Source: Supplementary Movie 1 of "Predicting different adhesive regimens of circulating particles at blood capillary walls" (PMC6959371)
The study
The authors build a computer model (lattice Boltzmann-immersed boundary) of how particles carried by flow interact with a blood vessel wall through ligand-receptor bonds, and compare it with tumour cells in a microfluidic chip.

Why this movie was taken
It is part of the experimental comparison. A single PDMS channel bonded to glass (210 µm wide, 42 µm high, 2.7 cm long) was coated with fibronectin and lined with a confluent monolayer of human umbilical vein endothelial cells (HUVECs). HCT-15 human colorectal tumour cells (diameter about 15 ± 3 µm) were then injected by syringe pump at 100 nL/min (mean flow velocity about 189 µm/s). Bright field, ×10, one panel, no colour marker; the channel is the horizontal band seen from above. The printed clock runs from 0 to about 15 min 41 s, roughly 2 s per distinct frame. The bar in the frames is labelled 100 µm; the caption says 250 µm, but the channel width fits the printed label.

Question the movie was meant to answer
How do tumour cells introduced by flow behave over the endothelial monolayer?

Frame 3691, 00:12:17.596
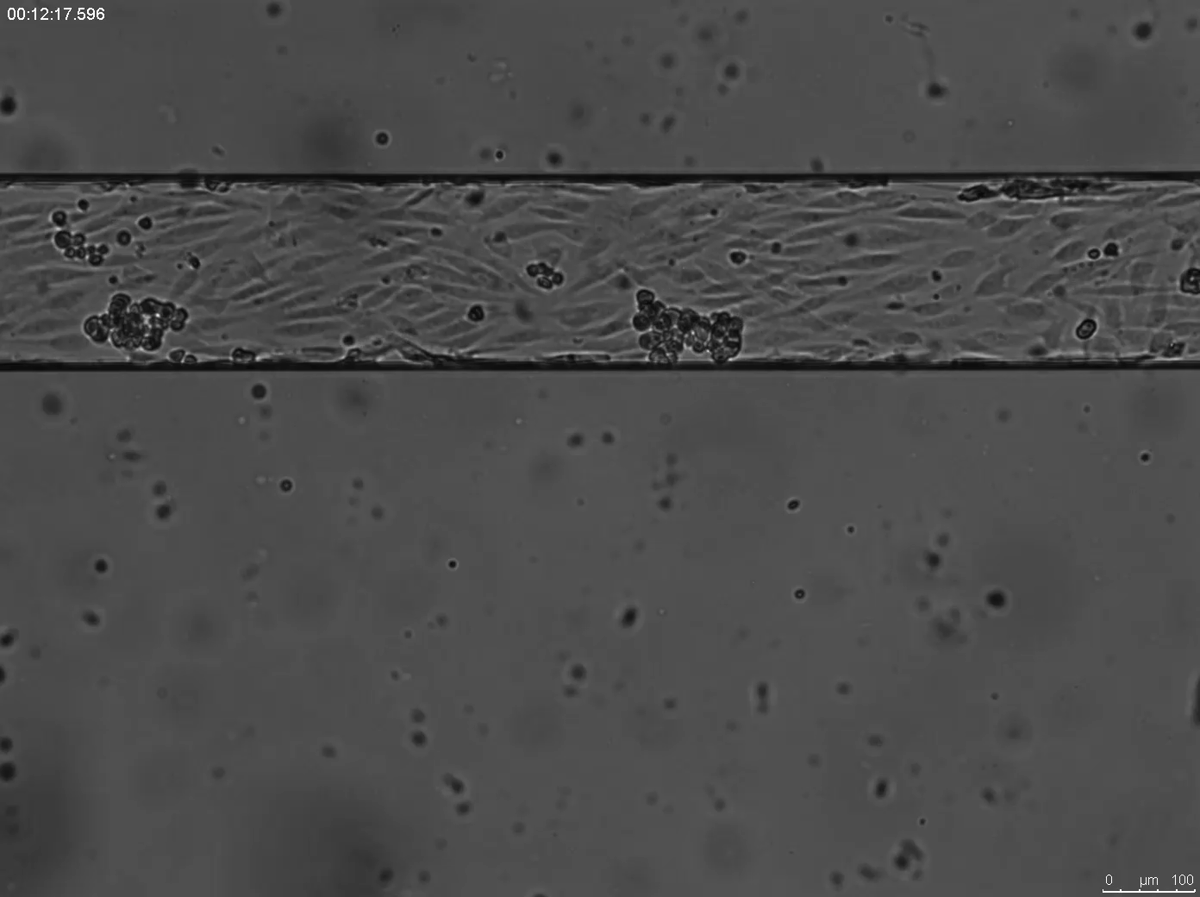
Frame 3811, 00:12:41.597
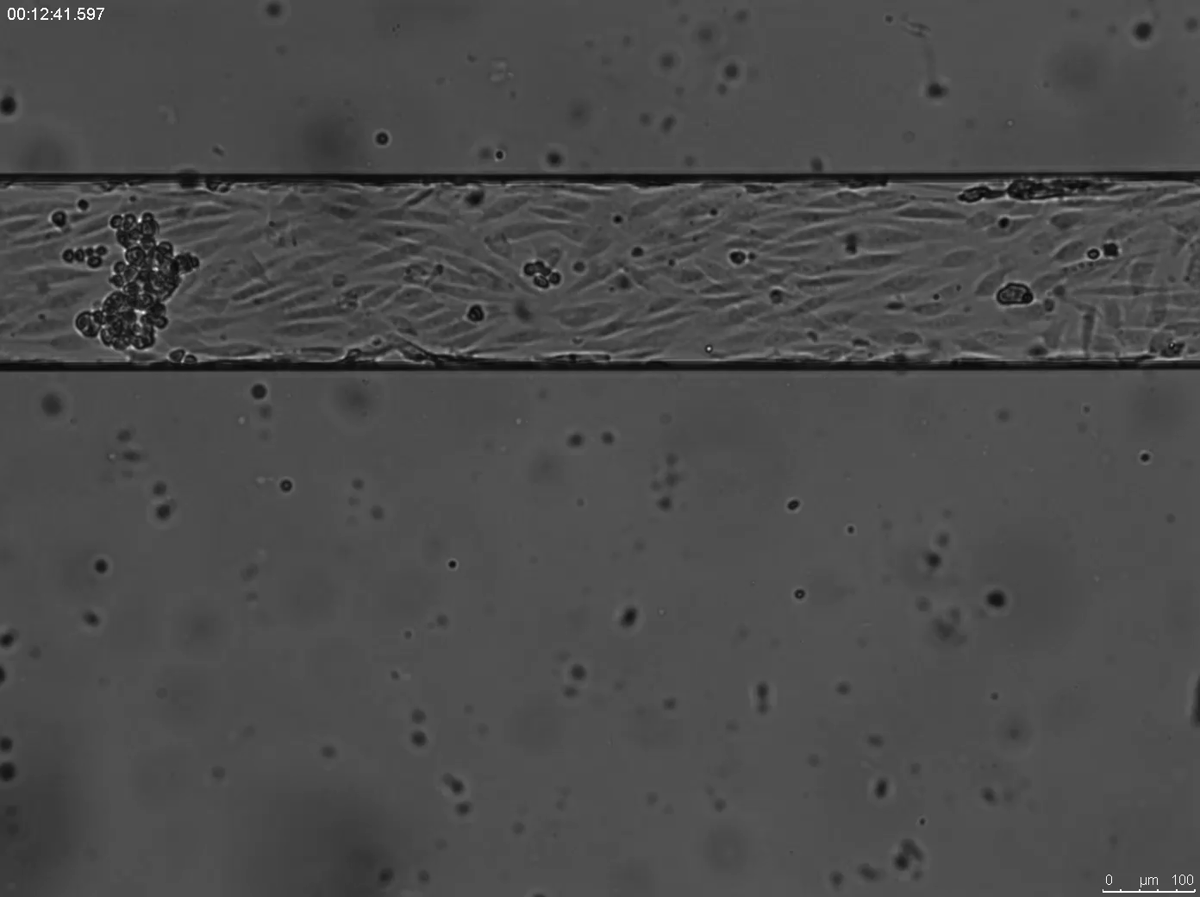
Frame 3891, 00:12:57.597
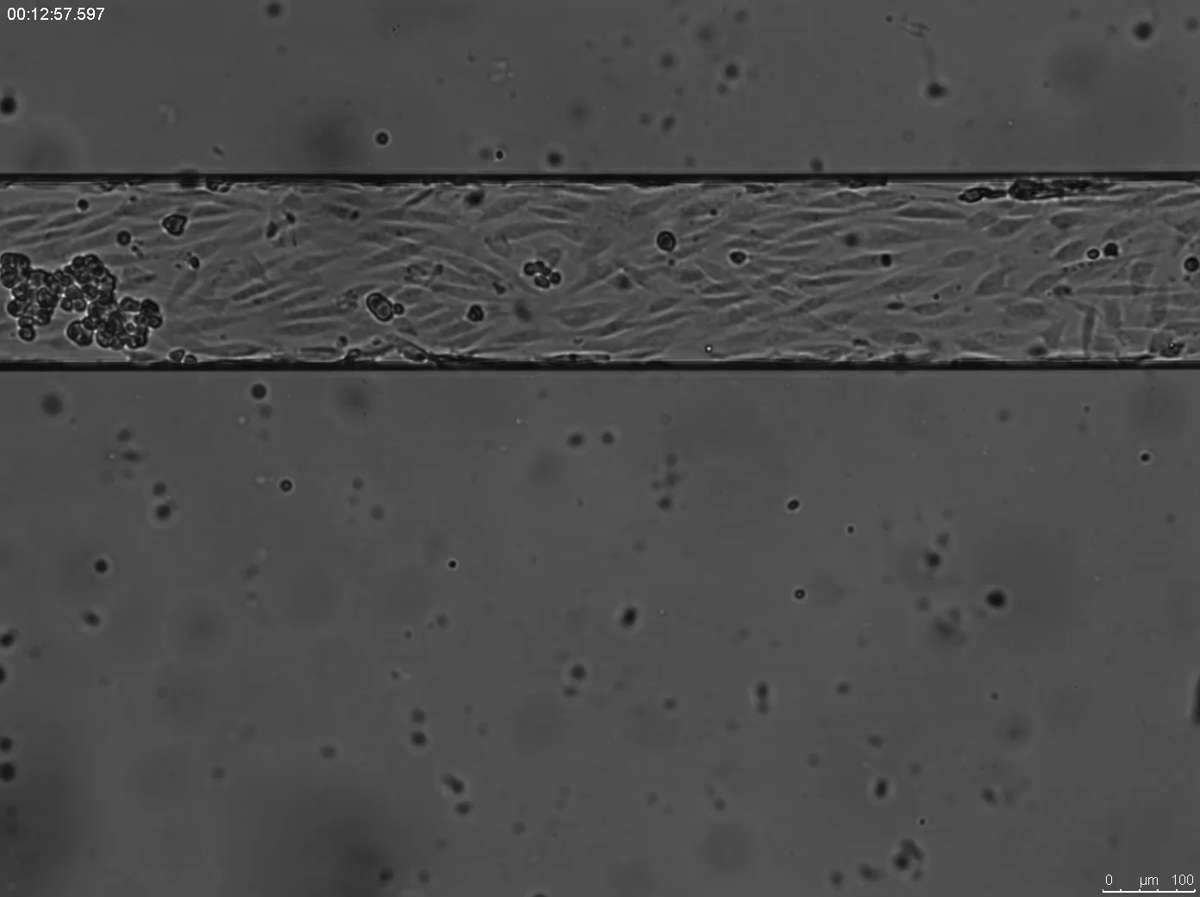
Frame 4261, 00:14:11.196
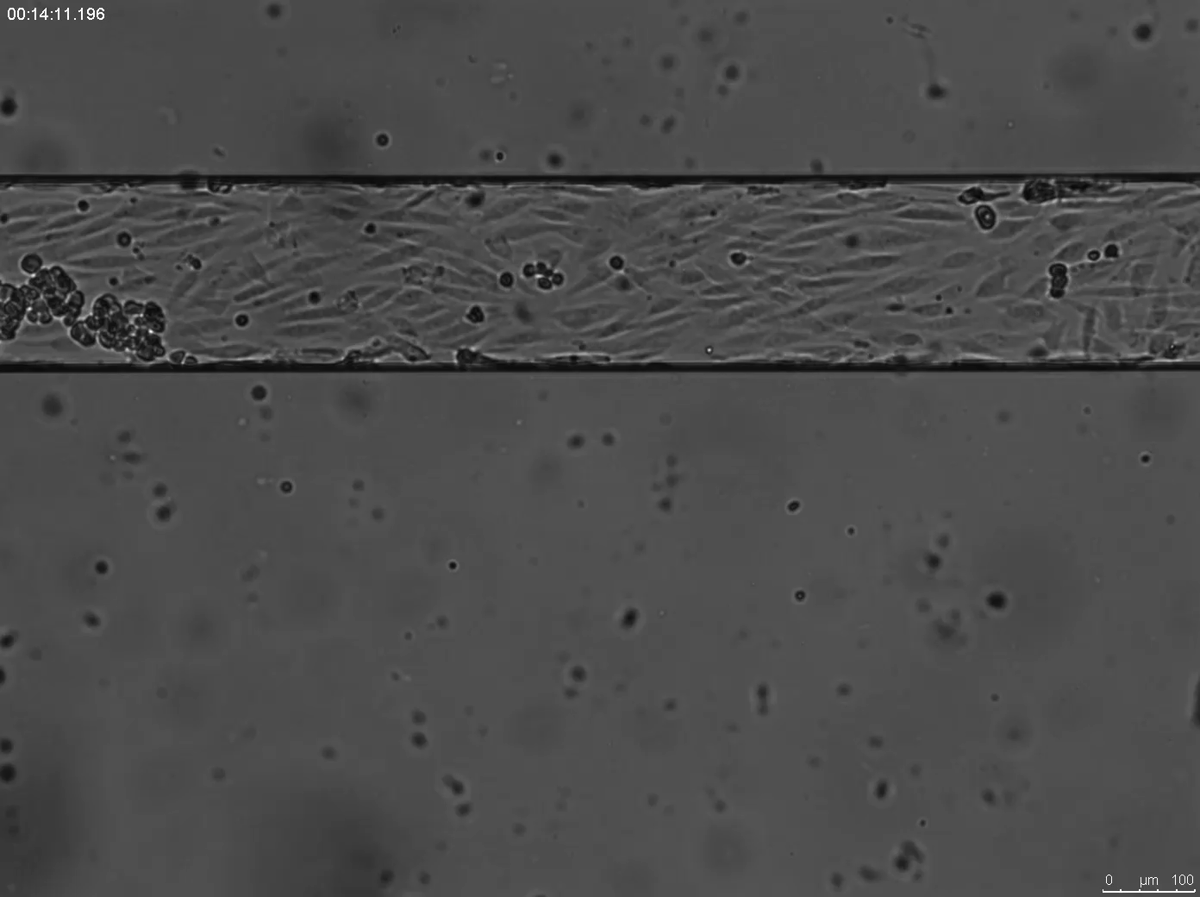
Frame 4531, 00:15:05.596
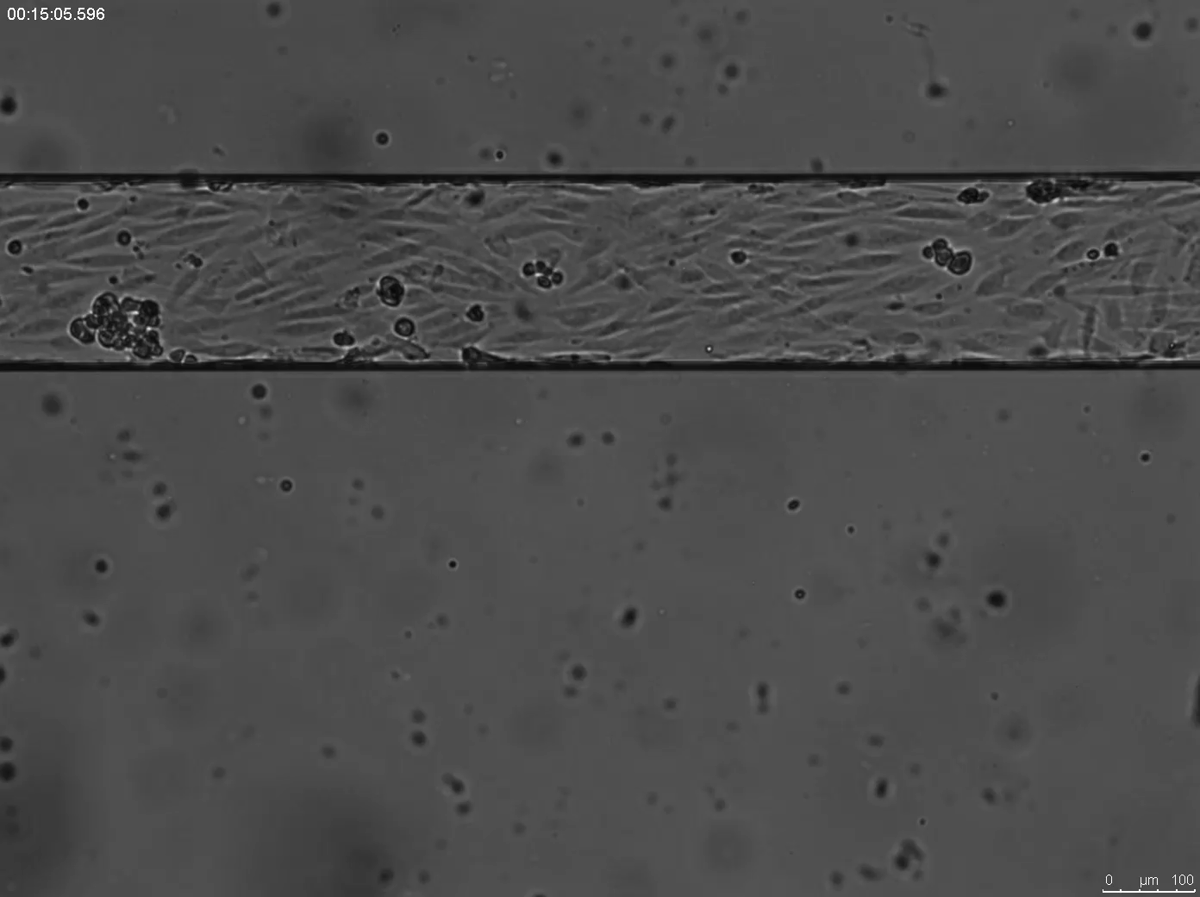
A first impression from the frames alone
The joint between two tumour-cell masses fails at or near their newest contact, leaving the clump about as it was. Seen: the aggregate met the clump by 12:38, swung to its downstream side, stayed joined by a narrowing neck and parted at about 14:25. The remaining clump has roughly the size and outline it had before the collision, and its base barely moved. Inference: contacts made within the last two minutes were weaker than both the older cell-cell contacts inside the clump and its attachment to the endothelium. Cadherin contacts are known to strengthen over minutes as they couple to actin, so contact age could set where a cluster breaks. The smaller contact area of the neck is the main alternative.

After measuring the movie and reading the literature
Cancer-cell clumps part at a thin, recent contact
Once in this single film a drifting clump of colon-cancer cells stuck to a parked clump for about 110 seconds, slid round it and came away at the single-cell contact between them, leaving the parked clump much as it was; that contact was both newer and thinner than the older one compared with it, so the film cannot say which of the two decided the break.

What cannot be concluded comes first. The claim that young contacts are weaker needs contacts of equal area and different age, or a known force. The film has neither, and it is the paper's only movie.

The event itself is real, once. A rolling aggregate of HCT-15 cells meets a parked clump at about 12:35, swings over it to the downstream side, stays joined and parts at 14:25-14:27. The field is stable. The clump left behind is largely the old one: area 3989 px before and 3992 after, with three of six parts found again 11-15 px downstream; one part matched weakly and two did not discriminate. Two corrections apply. The collision pushed and compacted the clump by about a cell diameter, and the equal area is partly luck, because a newcomer joined.

The joint was not one contact ageing for two minutes. It moved round the clump and ended as one small tail cell against the clump's left-hand pair, about 40-50 s old.

Two breaks at this pair could be measured. In both, the failing neck was narrower than the pair's own attachment, which held: 7-10 against 10-23 px, and 8-10 against 20-21 px. A join that held was slightly wider, 12-14 px. In both breaks the failing contact was probably also younger than the pair's attachment, some 5 and 8 minutes old. So width and age each score 2 of 2. Against age alone, the second contact was probably already two minutes old, and a young join held. Against width alone, that second neck was constant for at least 45 s before it gave way. I lean to geometry and load as sufficient, at about 55%.

The comparison with attachment to endothelium fails separately. After parting, the aggregate reached only about 3.5 um/s and slowed below 1 um/s, against about 18-31 um/s before the collision. It was still held by something, so the neck bore an unknown share of the drag.

The source paper reports single-cell rolling and says clusters pass without interacting; Fig. 1, the only experimental figure, shows nothing of this. Series pulling that parts doublets at the newer contact is already published for cells on pillars (PMC8694416). What remains is a single sighting in a flow channel. Cause and mechanism are untested.

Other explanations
1. Contact age is the main cause (first reader): about 30%. For: in 2 of 2 breaks the failed contact was probably younger than the pair-body contact, which held; the pair is seen on the clump from about frame 1961, i.e. about 5.4 and 7.9 min before the two breaks. Against: width gives the same ordering; the second contact was probably already two minutes old (one lobe cell touches the pair from about 2961-3041; identity inferred across a 1.6 s jump), so no common age at failure; a young join at 1681-1985 held for about 60 s.
2. Disturbance by passing cells, or release of a grip elsewhere, set the timing: about 10%. A group rides over the joint at 4105-4169, when the top gap widens; a single large cell sits on the aggregate until about 4329. Nothing visible strikes the neck at 4313-4337.
3. Many cells exchanged across the break: about 5%. Against: three of six parts re-identified and a similar outline. One or two exchanged cells under the overlap at 3809-3905 cannot be excluded.
4. Artefact (drift, splice, focus): no sign at this event.

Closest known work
PMC8694416 (opened) is nearest. Two cell doublets joined in series by a 1 h contact are pulled against a pillar; the doublets are detached at that contact, the older 18 h doublet staying whole for a second pull. Same: a newer cell-cell contact yields before an older one in series. Differs: pipette force, hours rather than seconds, engineered S180 cells, no flow or endothelium. Left as new: only this one sighting in a flow channel, with a contact site that migrates round the clump; no new mechanism.
PMC7808575 (opened by passages): clusters disaggregate more at higher wall shear over 6 h; no break site or contact age.
PMC8190030 (opened by passages): cell-cell rupture forces at 2 s contact.
PMC10815830 (opened by passages): mineral flocs grow, rearrange and break in shear; a physical analogue.
PMC12669973 (opened by passages): junction review; nothing closer in the passage returned.
PMC2684591 (listing only): breast-cancer cells on microfluidic endothelium.
Ten searches returned no report of this event.

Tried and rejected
Variance segmentation leaked into HUVEC edges and neighbours; replaced by a dark-pixel mask. Dense optical flow was computed but not used: collision steps are tens of pixels per frame. Neck width at threshold 76 merges necks in the main event and in the holding join. Knuckle and low-right patch matches failed their control. Last-in-first-out loss as a rule is not supported: the second lobe seems to include a cell resident for minutes. Narrowness as the trigger of timing is not supported: the second neck was constant for at least 45 s. Template tracking of that lobe failed after 3585 (r 0.22) and is not used.

